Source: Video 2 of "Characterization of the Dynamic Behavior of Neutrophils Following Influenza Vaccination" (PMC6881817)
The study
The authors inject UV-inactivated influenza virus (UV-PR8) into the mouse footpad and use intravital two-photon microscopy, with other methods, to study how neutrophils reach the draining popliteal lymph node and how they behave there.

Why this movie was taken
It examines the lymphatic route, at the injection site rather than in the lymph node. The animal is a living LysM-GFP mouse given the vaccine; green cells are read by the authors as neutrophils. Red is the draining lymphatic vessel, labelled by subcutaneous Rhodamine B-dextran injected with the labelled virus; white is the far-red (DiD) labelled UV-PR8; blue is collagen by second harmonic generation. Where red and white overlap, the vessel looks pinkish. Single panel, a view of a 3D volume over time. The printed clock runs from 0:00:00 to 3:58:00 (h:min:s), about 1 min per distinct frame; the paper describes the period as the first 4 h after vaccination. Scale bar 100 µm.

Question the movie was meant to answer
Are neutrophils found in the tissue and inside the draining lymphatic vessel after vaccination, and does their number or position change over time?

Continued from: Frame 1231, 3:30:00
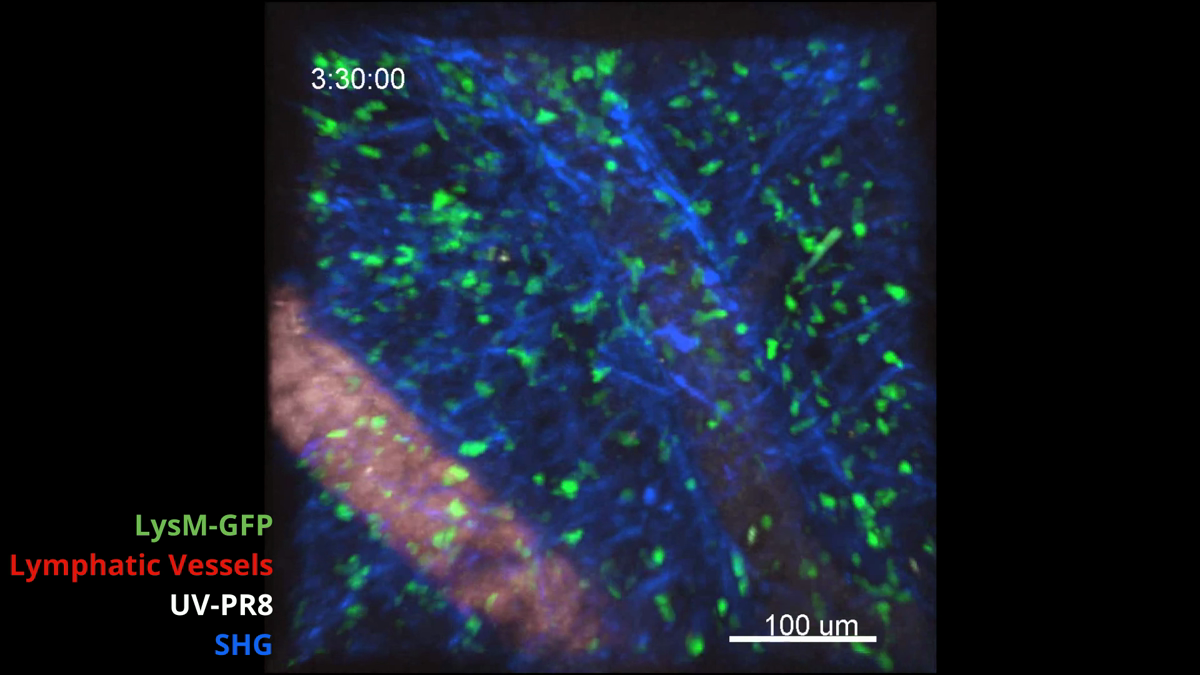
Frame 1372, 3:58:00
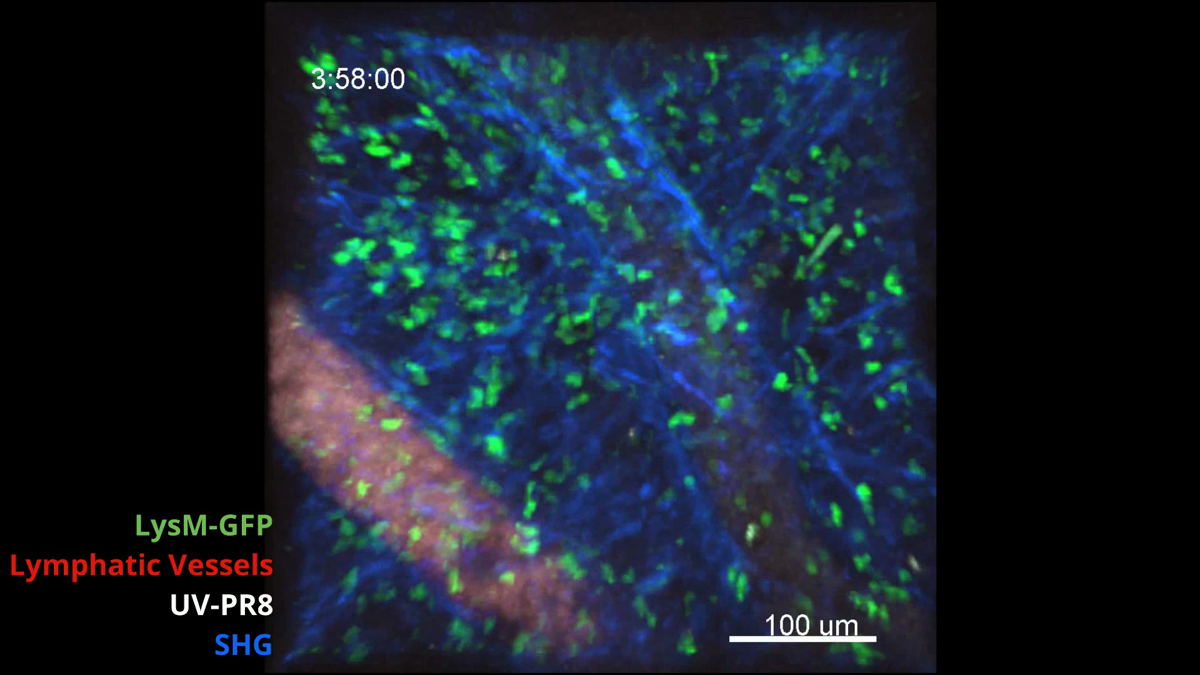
LysM-GFP cells between the lymphatic and the collagen bundle have built the broadest and longest-lasting gathering on this side. The compact group of 3:30 loosens by 3:35-3:39, then more cells fill the surrounding matrix, and by 3:44 many lie in an arc around the fixed pale deposit. They stay dense to 3:58, constantly rearranging, over roughly 150 µm. The number within 50 µm of the deposit is about twice that of the first half hour. The densest patch usually lies about 40 µm to one side, where groups also formed at 2:45 and 3:30. A persistent local cue is therefore likely, with the deposit, perhaps trapped virus or debris, one candidate and LTB4-type relay probably spreading the call. Continued recruitment from blood probably adds cells, but redistribution would also contribute.

The lymphatic gains cells only slowly. Occupancy dips around 3:31-3:37, is highest near 3:49, and is about twenty at 3:58, and cells have also become common on the vessel's other flank. Traffic at its edge still runs both ways: one large cell is about 25 µm inside the outline at 3:43, and apparently the same cell is back at the margin by 3:46-3:47. Over four hours, then, cells increase in the tissue and come to associate with the vessel from about 1:20; presence inside its lumen is likely but not resolved in this view.

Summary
Skin lymph drains injected virus from the outset, while LysM-GFP cells, read as neutrophils, build up around the vessel later. At 0:00 the lymphatic already holds dextran and UV-PR8, but no clear GFP cells. By 0:30 cells crawl through the matrix and change shape within minutes, and by 0:52 they are denser on both sides of the collagen bundle. Recruitment from blood probably supplies many of them, although entry from outside the imaged volume would look the same. The two sides then diverge: far-side cells peak around 1:00-1:10 and fall back, while cells between bundle and lymphatic roughly double over the movie. Cells also gather and disperse. A far-side swarm forms from 0:41, re-forms in the same place at 1:02-1:05 and disperses by 1:23, suggesting short-lived attractants relayed between cells. From about 1:20 cells persistently overlie the lymphatic, rising slowly to about twenty by the end. Those that can be followed crawl at several micrometres a minute and some move inward and back, so they are not simply swept along by lymph. From 3:44 to 3:58 a broad gathering occupies the matrix around a fixed pale deposit, without a matching surge at the vessel.

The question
The movie answers this partly. It clearly shows LysM-GFP cells in the tissue, increasing and redistributing: compare 0:00 with 0:52, then 3:58. Association with the lymphatic also changes clearly: none is evident inside at 0:00, few cells overlie it before 1:20, then about twelve at 2:00, seventeen around 2:30-3:00 and twenty at 3:58. These are approximate counts of GFP spots over the vessel. Many lie well within its outline, so presence in the lumen is likely. The projected volume cannot separate lumen from wall or overlying tissue, however. One cell followed about 20 µm inward from the margin at 3:08-3:11 was back at the margin by 3:15, which fits crawling on or over the wall as well as entry. Neutrophil identity rests on LysM-GFP, and without an uninjected or vehicle-injected control, vaccination cannot be separated from needle injury. In mouse ear skin, sterile injury also recruited neutrophils, but they went on to the draining node only when bacteria were present [PMC4479041].

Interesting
1. A second, branched channel about 50 µm wide runs beside the collagen bundle. It is faintly labelled at 0:00, and its signal above the surrounding matrix roughly doubles by 3:58. Several rounded LysM-GFP cells along it barely move for hours. It could be a blood vessel receiving recirculated dye, with perivascular residents, or a second lymphatic filling slowly. I am sure of the channel but not of its identity. LYVE-1 and CD31 staining plus an intravenous tracer would distinguish these.

2. The lymphatic dims by about a quarter and narrows slightly, from about 75 to 70 µm, while its colour balance stays nearly constant. Dextran and virus signals therefore fade together, which suggests a falling supply from the injection site rather than selective loss of virus. Confidence is moderate, because bleaching or a shift in depth could also dim it. A bleaching control and separate channel intensities would test it.

3. Cells gather repeatedly, at 2:45, 3:30 and from 3:44, on nearly the same patch about 40 µm from a pale deposit present from the start. The deposit may be trapped virus or debris, or the true cue may be unlabelled in that patch. I am fairly sure of the repeated site, but low on cause. Channel separation and correlative electron microscopy could identify the deposit; LTB4-receptor blockade and vehicle injection would test relay and vaccine dependence.

